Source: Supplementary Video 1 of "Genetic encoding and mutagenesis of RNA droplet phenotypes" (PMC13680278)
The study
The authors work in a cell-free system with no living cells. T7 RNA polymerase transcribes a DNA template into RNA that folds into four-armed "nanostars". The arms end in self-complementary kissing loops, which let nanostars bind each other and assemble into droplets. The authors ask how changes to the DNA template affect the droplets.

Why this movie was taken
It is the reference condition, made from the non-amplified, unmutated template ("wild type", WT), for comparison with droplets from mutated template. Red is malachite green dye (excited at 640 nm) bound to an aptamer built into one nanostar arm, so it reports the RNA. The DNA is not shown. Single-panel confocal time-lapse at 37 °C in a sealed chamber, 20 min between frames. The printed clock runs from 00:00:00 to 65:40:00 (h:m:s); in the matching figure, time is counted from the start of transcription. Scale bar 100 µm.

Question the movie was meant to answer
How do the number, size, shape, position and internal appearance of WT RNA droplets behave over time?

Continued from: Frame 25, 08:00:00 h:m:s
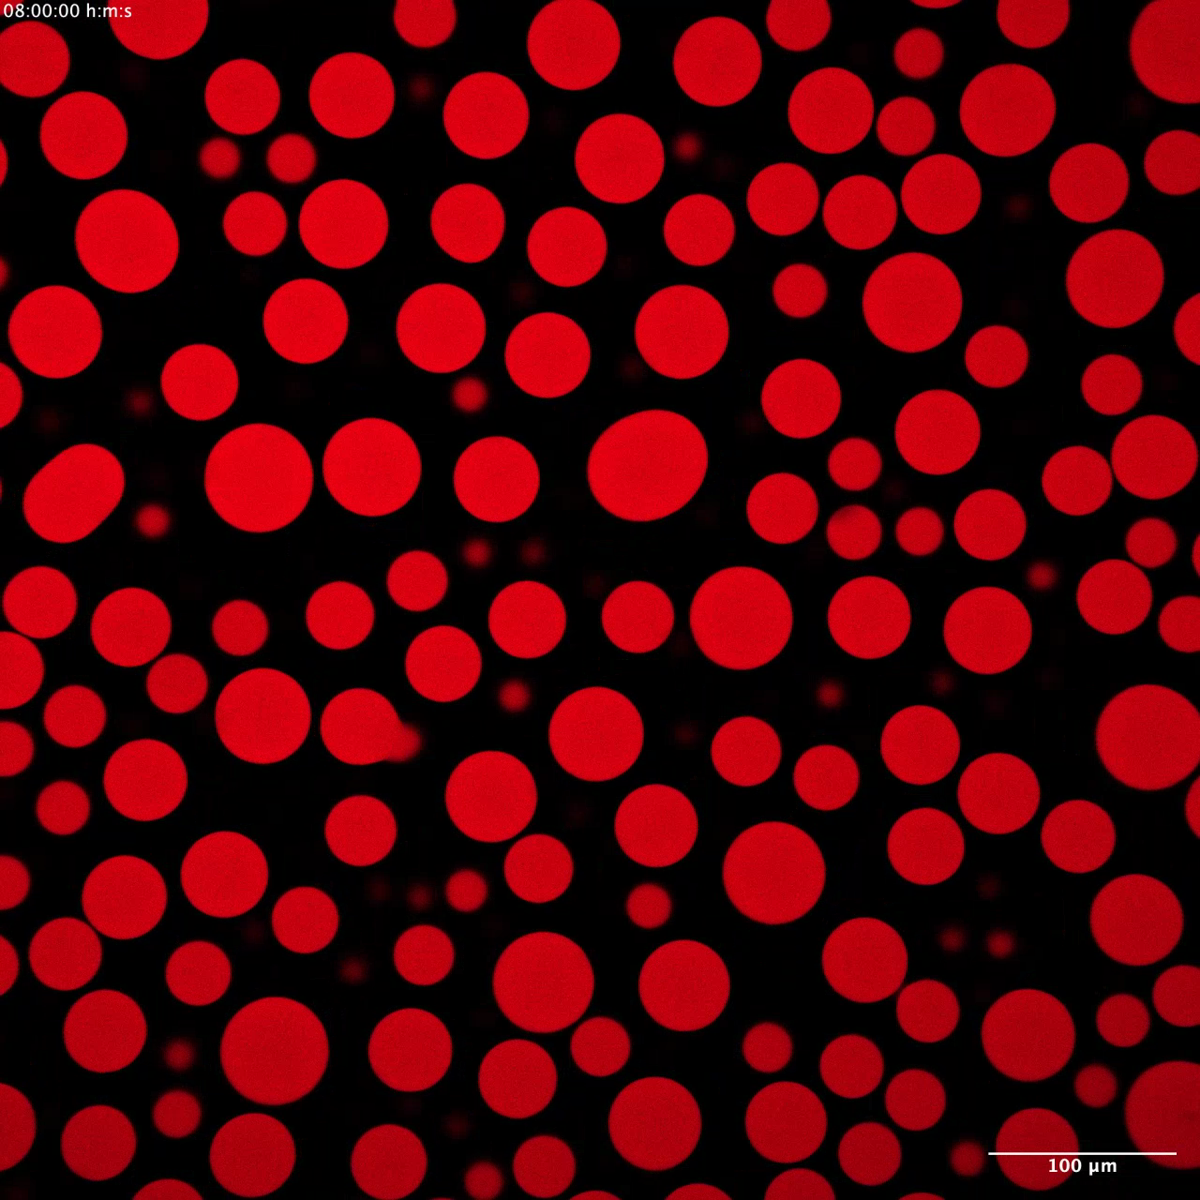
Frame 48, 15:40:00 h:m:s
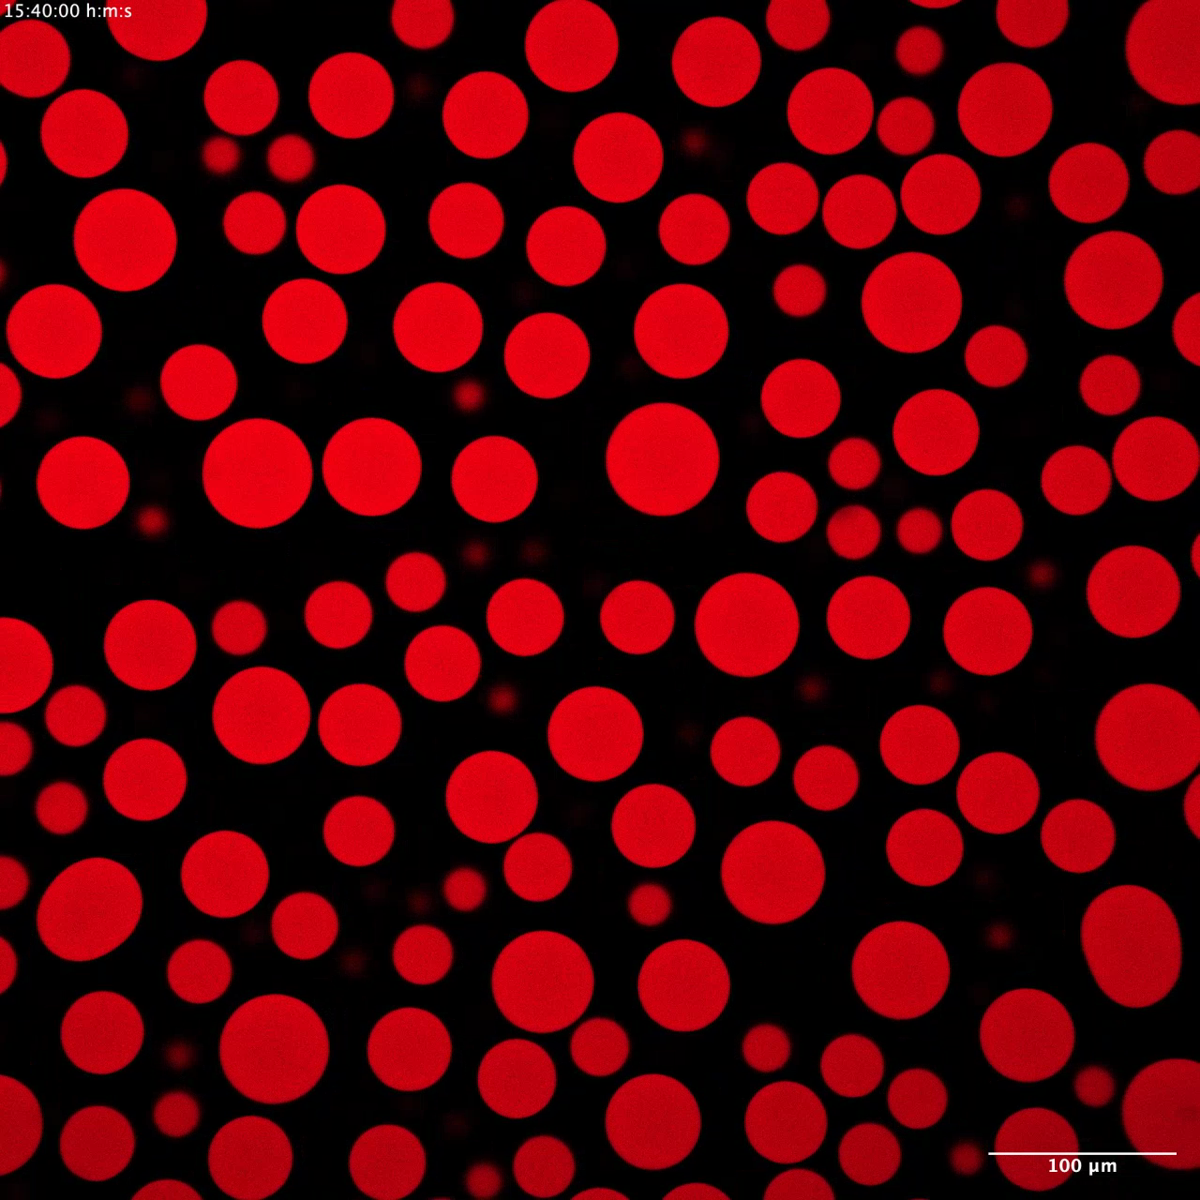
Coarsening has nearly run out of partners: the RNA is still liquid, but droplets now rarely meet. About eight mergers are evident in nearly eight hours, five by 10:00 and three from 14:20 onward, including two short cascades near the right edge in which a freshly fused body met a further neighbour. At lower left, two droplets sat almost touching from 08:00 until at least 14:20, then fused into an oval about 60 µm long. The delay probably reflects a remaining gap or slowly draining film between them. Once joined, droplets still flow: a pair at left was oval at 09:20 and round by 10:40, and bodies formed at 14:40 relax about as fast as those of similar size at 02:20–04:00, so kissing-loop bonds have not visibly hardened.

Untouched droplets keep their size, including small ones beside much larger neighbours, so neither new RNA nor nanostar transfer between droplets (Ostwald ripening) is noticeable. Malachite green signal rose by only about 4% and has levelled off.

Many blurred beads have also stayed in place for the whole interval while dimming. They are therefore more likely small droplets resting on the floor below the focal plane than droplets still sinking. Malachite green signal remains even within droplets, without cavities.

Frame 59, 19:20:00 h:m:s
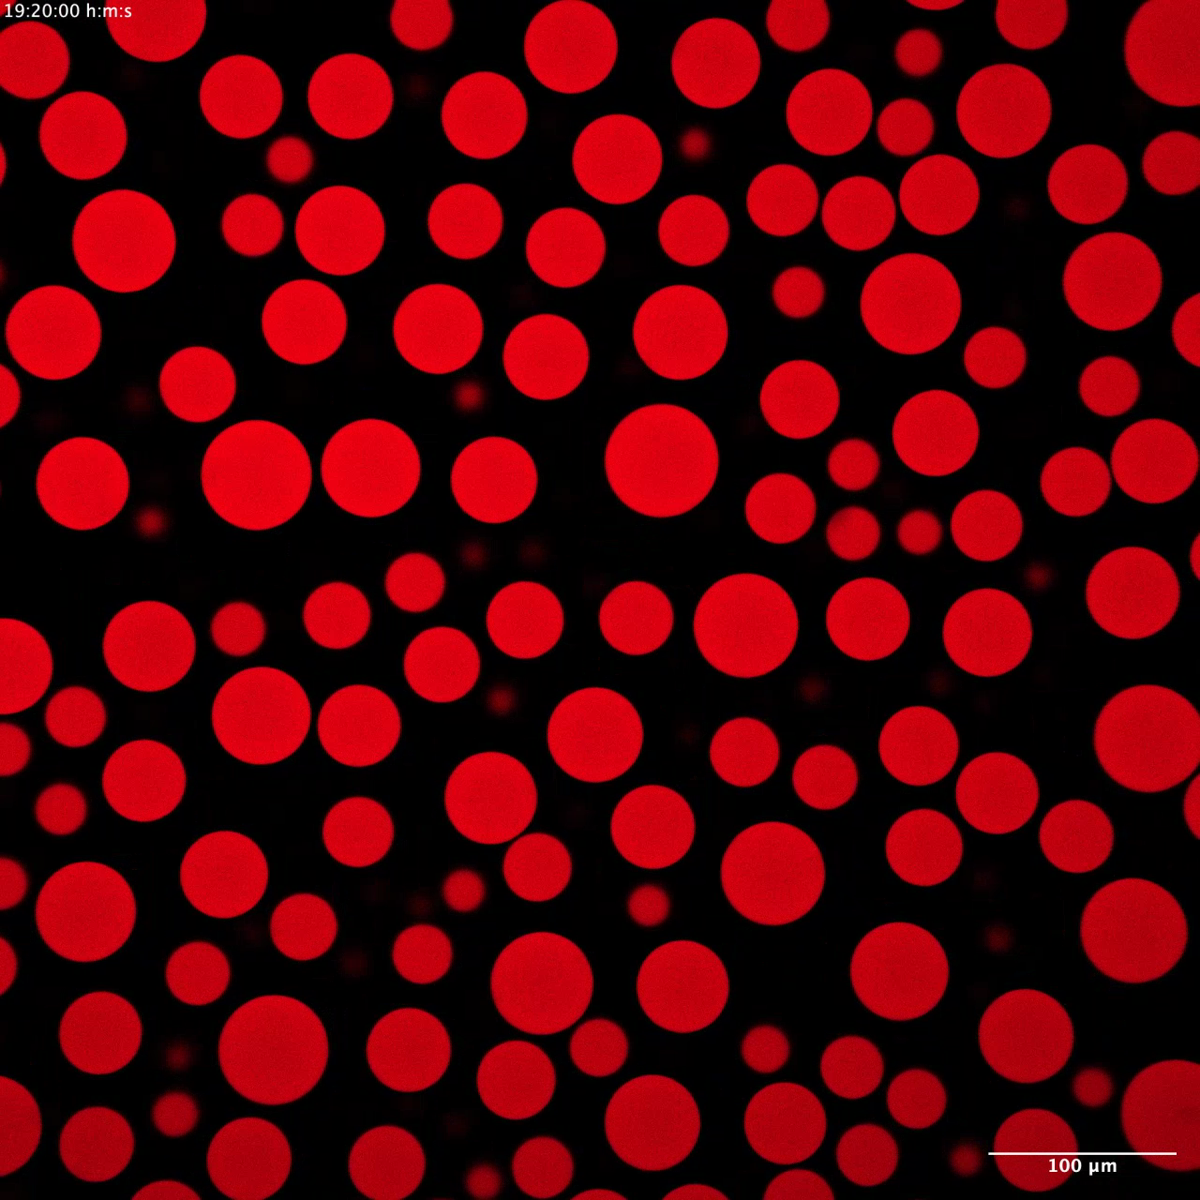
The RNA droplets are close to a standstill because they rarely meet, yet they still behave as liquid when they do. I can find only one new merger in this interval. At upper left, a blurred bead joined the droplet above it by 16:00, briefly making an elongated body, and by 17:00 it was a disc. That disc is about 45 µm across, up from 40 µm. The gain equals a sphere of about 30 µm, although the bead showed a cross-section of only about 19 µm. This fits a small droplet sitting on the floor and cut above its widest point, as I suggested earlier.

Surface tension also finished two older fusions: the lower-left oval was nearly round by 16:20, and the lower-right one by about 17:00. Kissing-loop bonds therefore still exchange partners at 16–17 hours.

For the next two hours essentially nothing changed. Near-touching pairs stayed separate, small droplets kept their size beside large ones, and malachite green signal remained even, without cavities.

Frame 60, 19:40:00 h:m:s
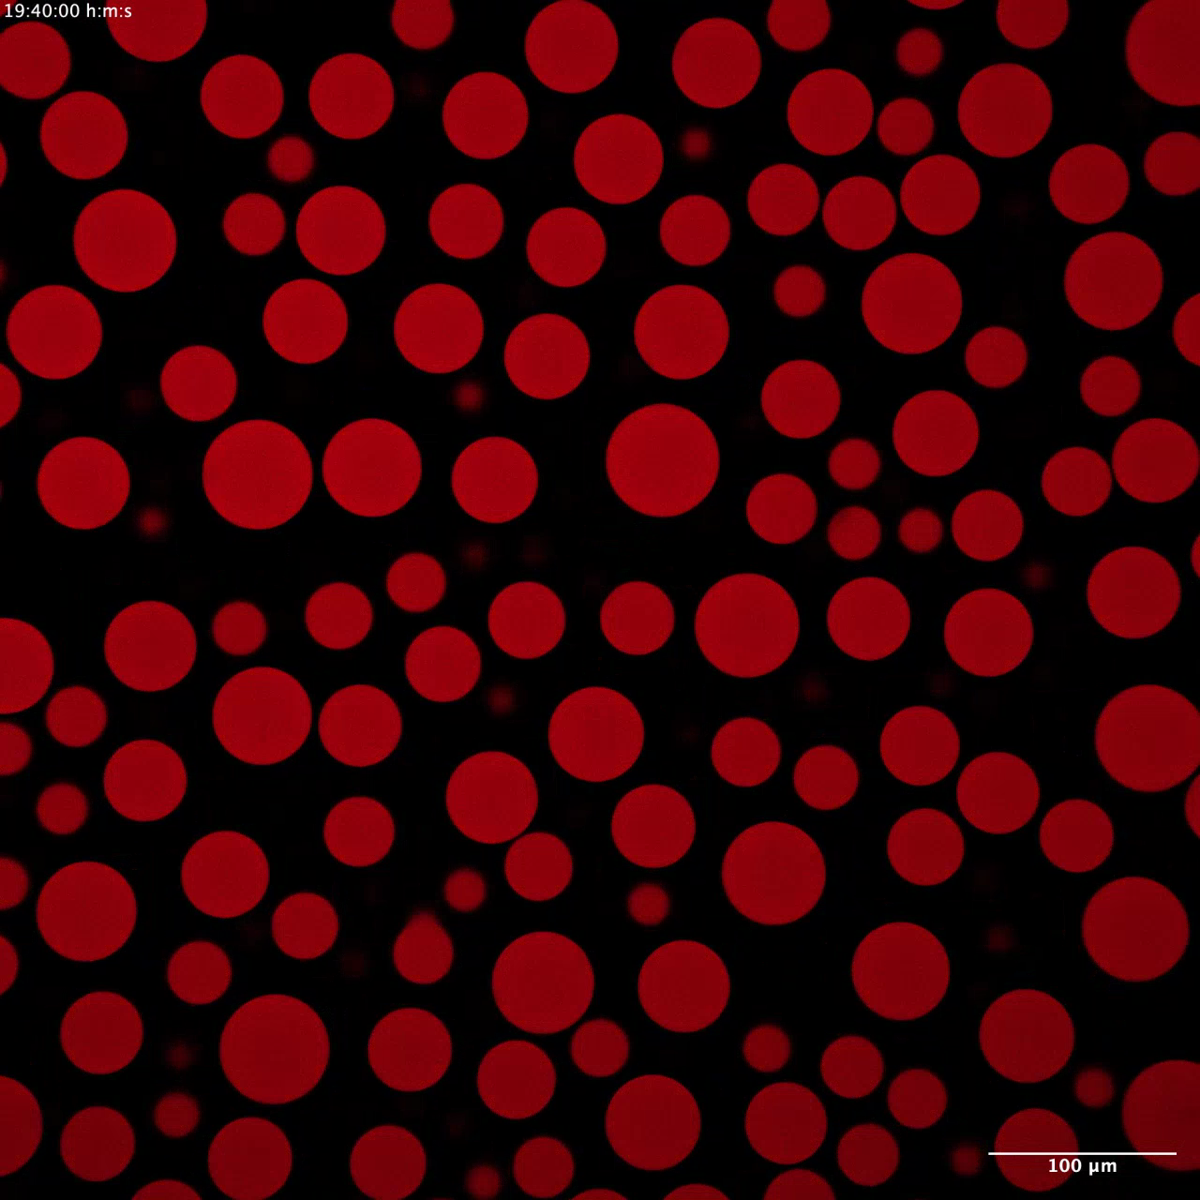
The RNA droplets are still liquid enough to fuse at nearly 20 hours, but only one new merger appears in this interval. At lower left, a droplet about 32 µm across was round, with a faint bead just above it. Now it is a teardrop with its blurred tip where the bead lay. Probably the two have joined and surface tension has not yet drawn the tip in, which fits small, low-lying beads acting as fusion partners. Other droplets have kept their size and spacing.

Malachite green signal has fallen by about 32% in all droplets within 20 minutes, by the same fraction everywhere in the field. RNA loss on that scale should shrink droplets, which has not happened, and bleaching or dye loss should usually be gradual. The mutant movie drops by the same fraction at the same clock time, so this is almost certainly a changed imaging setting rather than chemistry in these droplets. Larger droplets are about 6% dimmer at the centre than near the rim, equally so before and after the step, which light absorption or scattering inside a thick droplet could cause. No cavities are visible.

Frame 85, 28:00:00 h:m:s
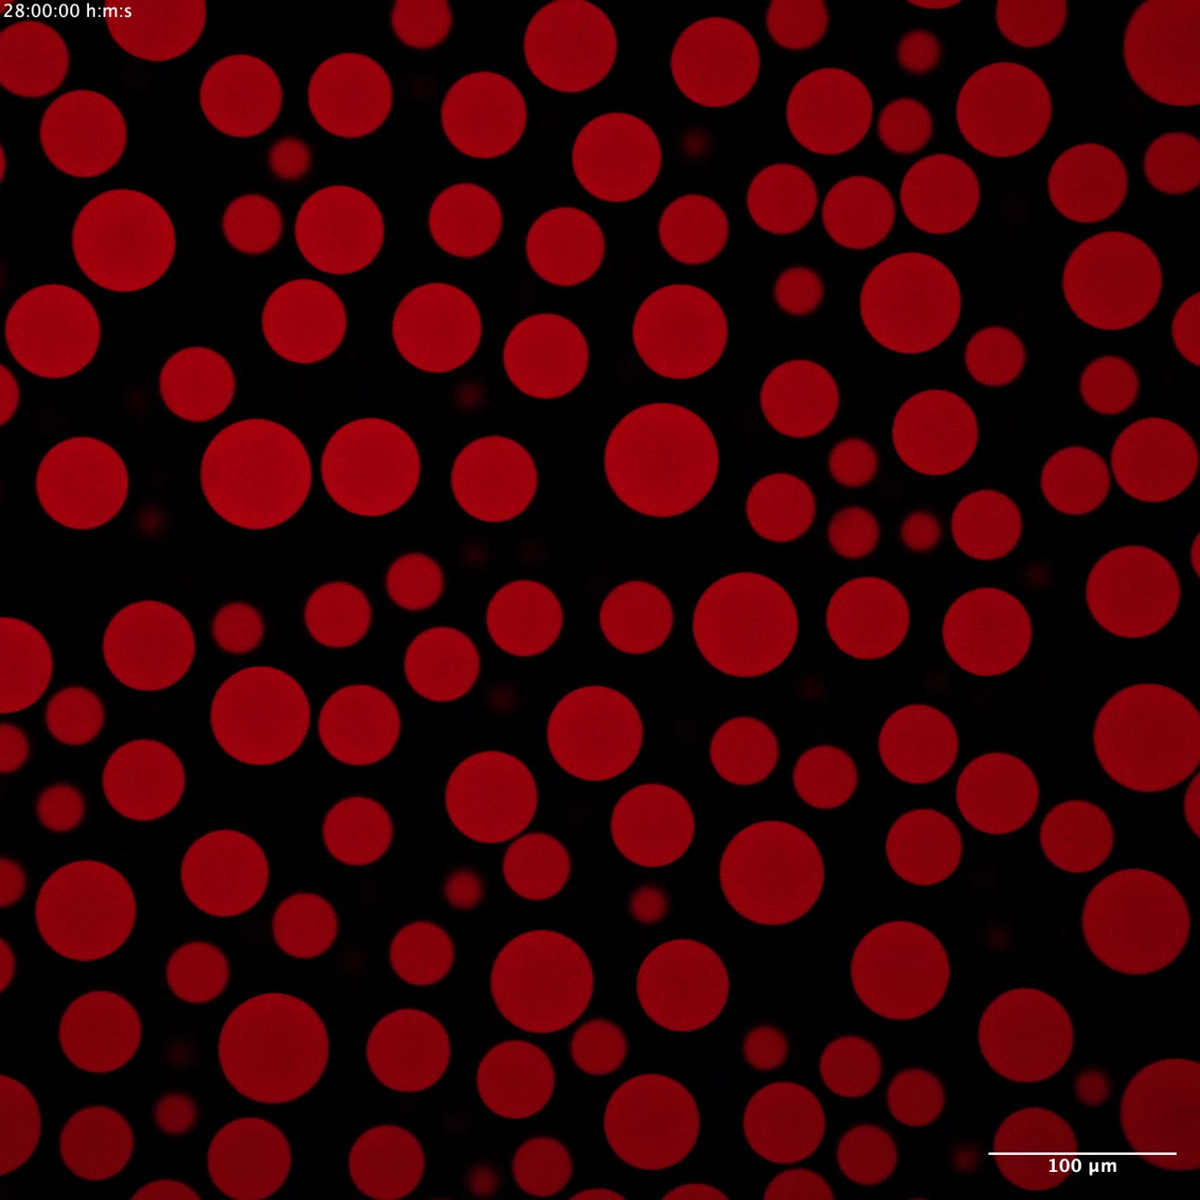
The RNA droplets have reached a near-standstill: over more than eight hours I find no clear new merger, only the completion of one already begun. At lower left, the teardrop from 19:40 was round by 21:00 and is now a disc about 34 µm across. Its tip was therefore a real fusion, and kissing-loop bonds were still exchanging partners at 20–21 hours. With no later fusion to watch, fluidity after that is untested. Nearly touching pairs below the centre and at the right edge stayed separate, so lack of contact remains the likely limit.

The smallest blurred beads dimmed, and droplet cross-sections narrowed according to size: by about 3 µm for those under 25 µm, 1.4 µm at 25–35 µm, and essentially nothing above 45 µm. A focal rise of about 1 µm would explain this for spheres resting on a common floor, though slow nanostar loss from small droplets cannot be excluded.

Malachite green signal fluctuated but did not keep falling after the 19:40 drop, which agrees with an imaging change rather than progressive bleaching or RNA loss. No cavities have appeared.

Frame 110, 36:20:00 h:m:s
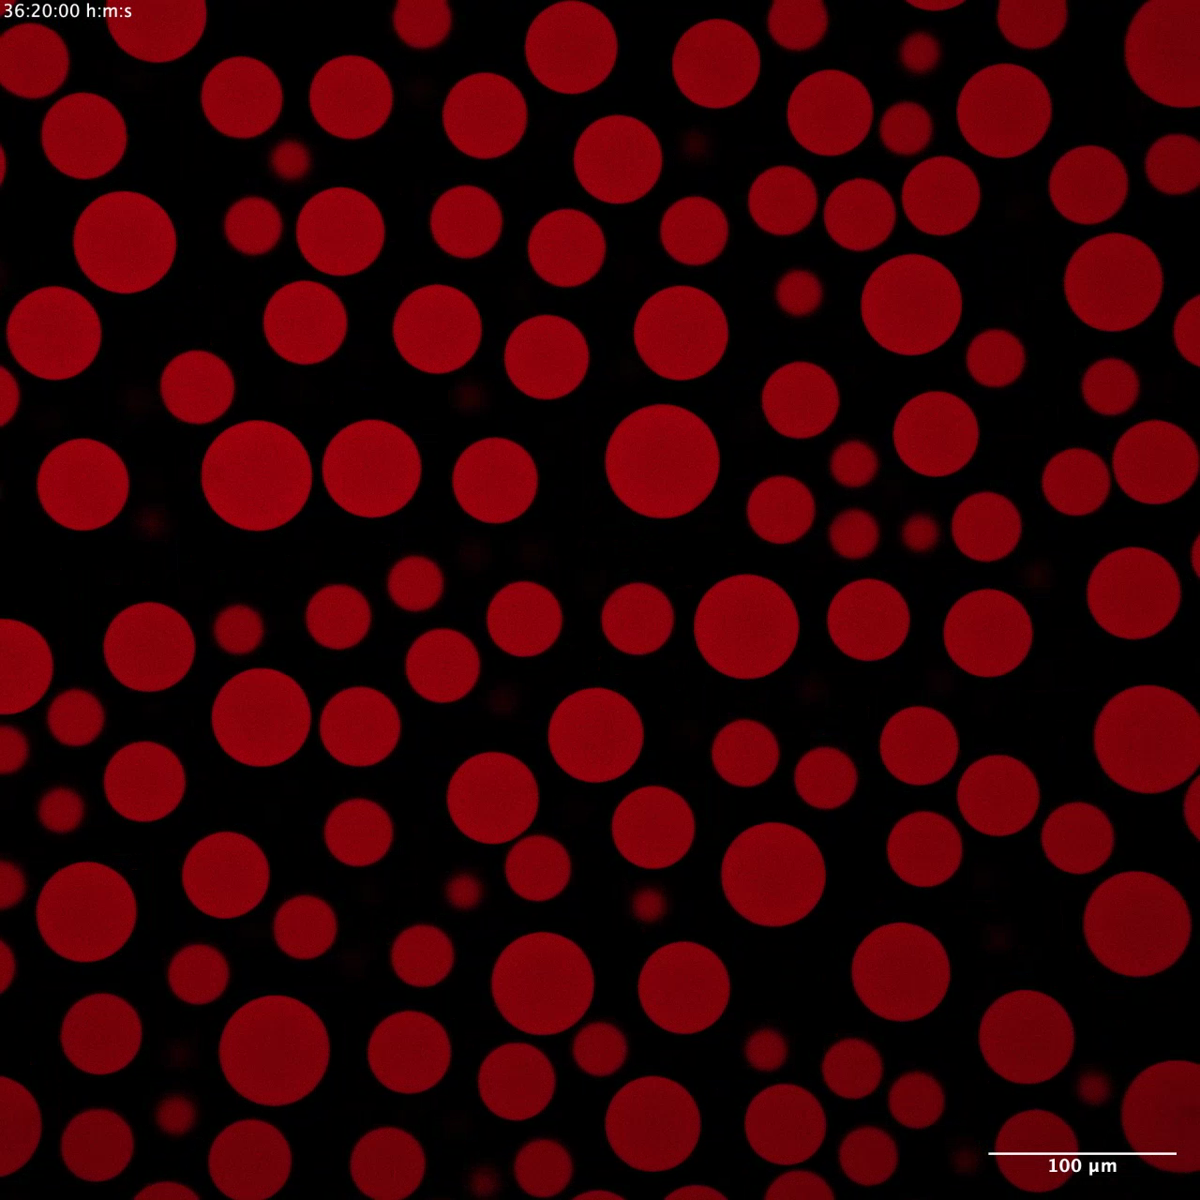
The RNA droplets are effectively static: over more than eight hours I see no merger or new droplet, and droplets wider than 45 µm keep their size to within about 0.2 µm. The whole field shifts together by about 1 µm, which is stage drift, while the spacing between neighbours holds to a few tenths of a micrometre. Even the pair below centre, with a gap of only about 2 µm, stays apart.

That stillness says something about what holds the droplets. A droplet 50 µm across, free in watery buffer, should wander tens of micrometres by Brownian motion in this time, and several even with drag near the floor. Weak adhesion to the floor therefore probably pins them, although a thicker buffer would also slow them. This would explain why partners no longer meet, but with no fusions the RNA's fluidity remains untested.

Low-lying blurred beads dimmed further and sections of 25–35 µm narrowed by nearly 1 µm, again fitting a slow focal rise, with nanostar loss from small droplets not excluded. Malachite green signal eased by about 6% in all larger droplets and no cavities have formed, so RNA breakdown is not apparent.

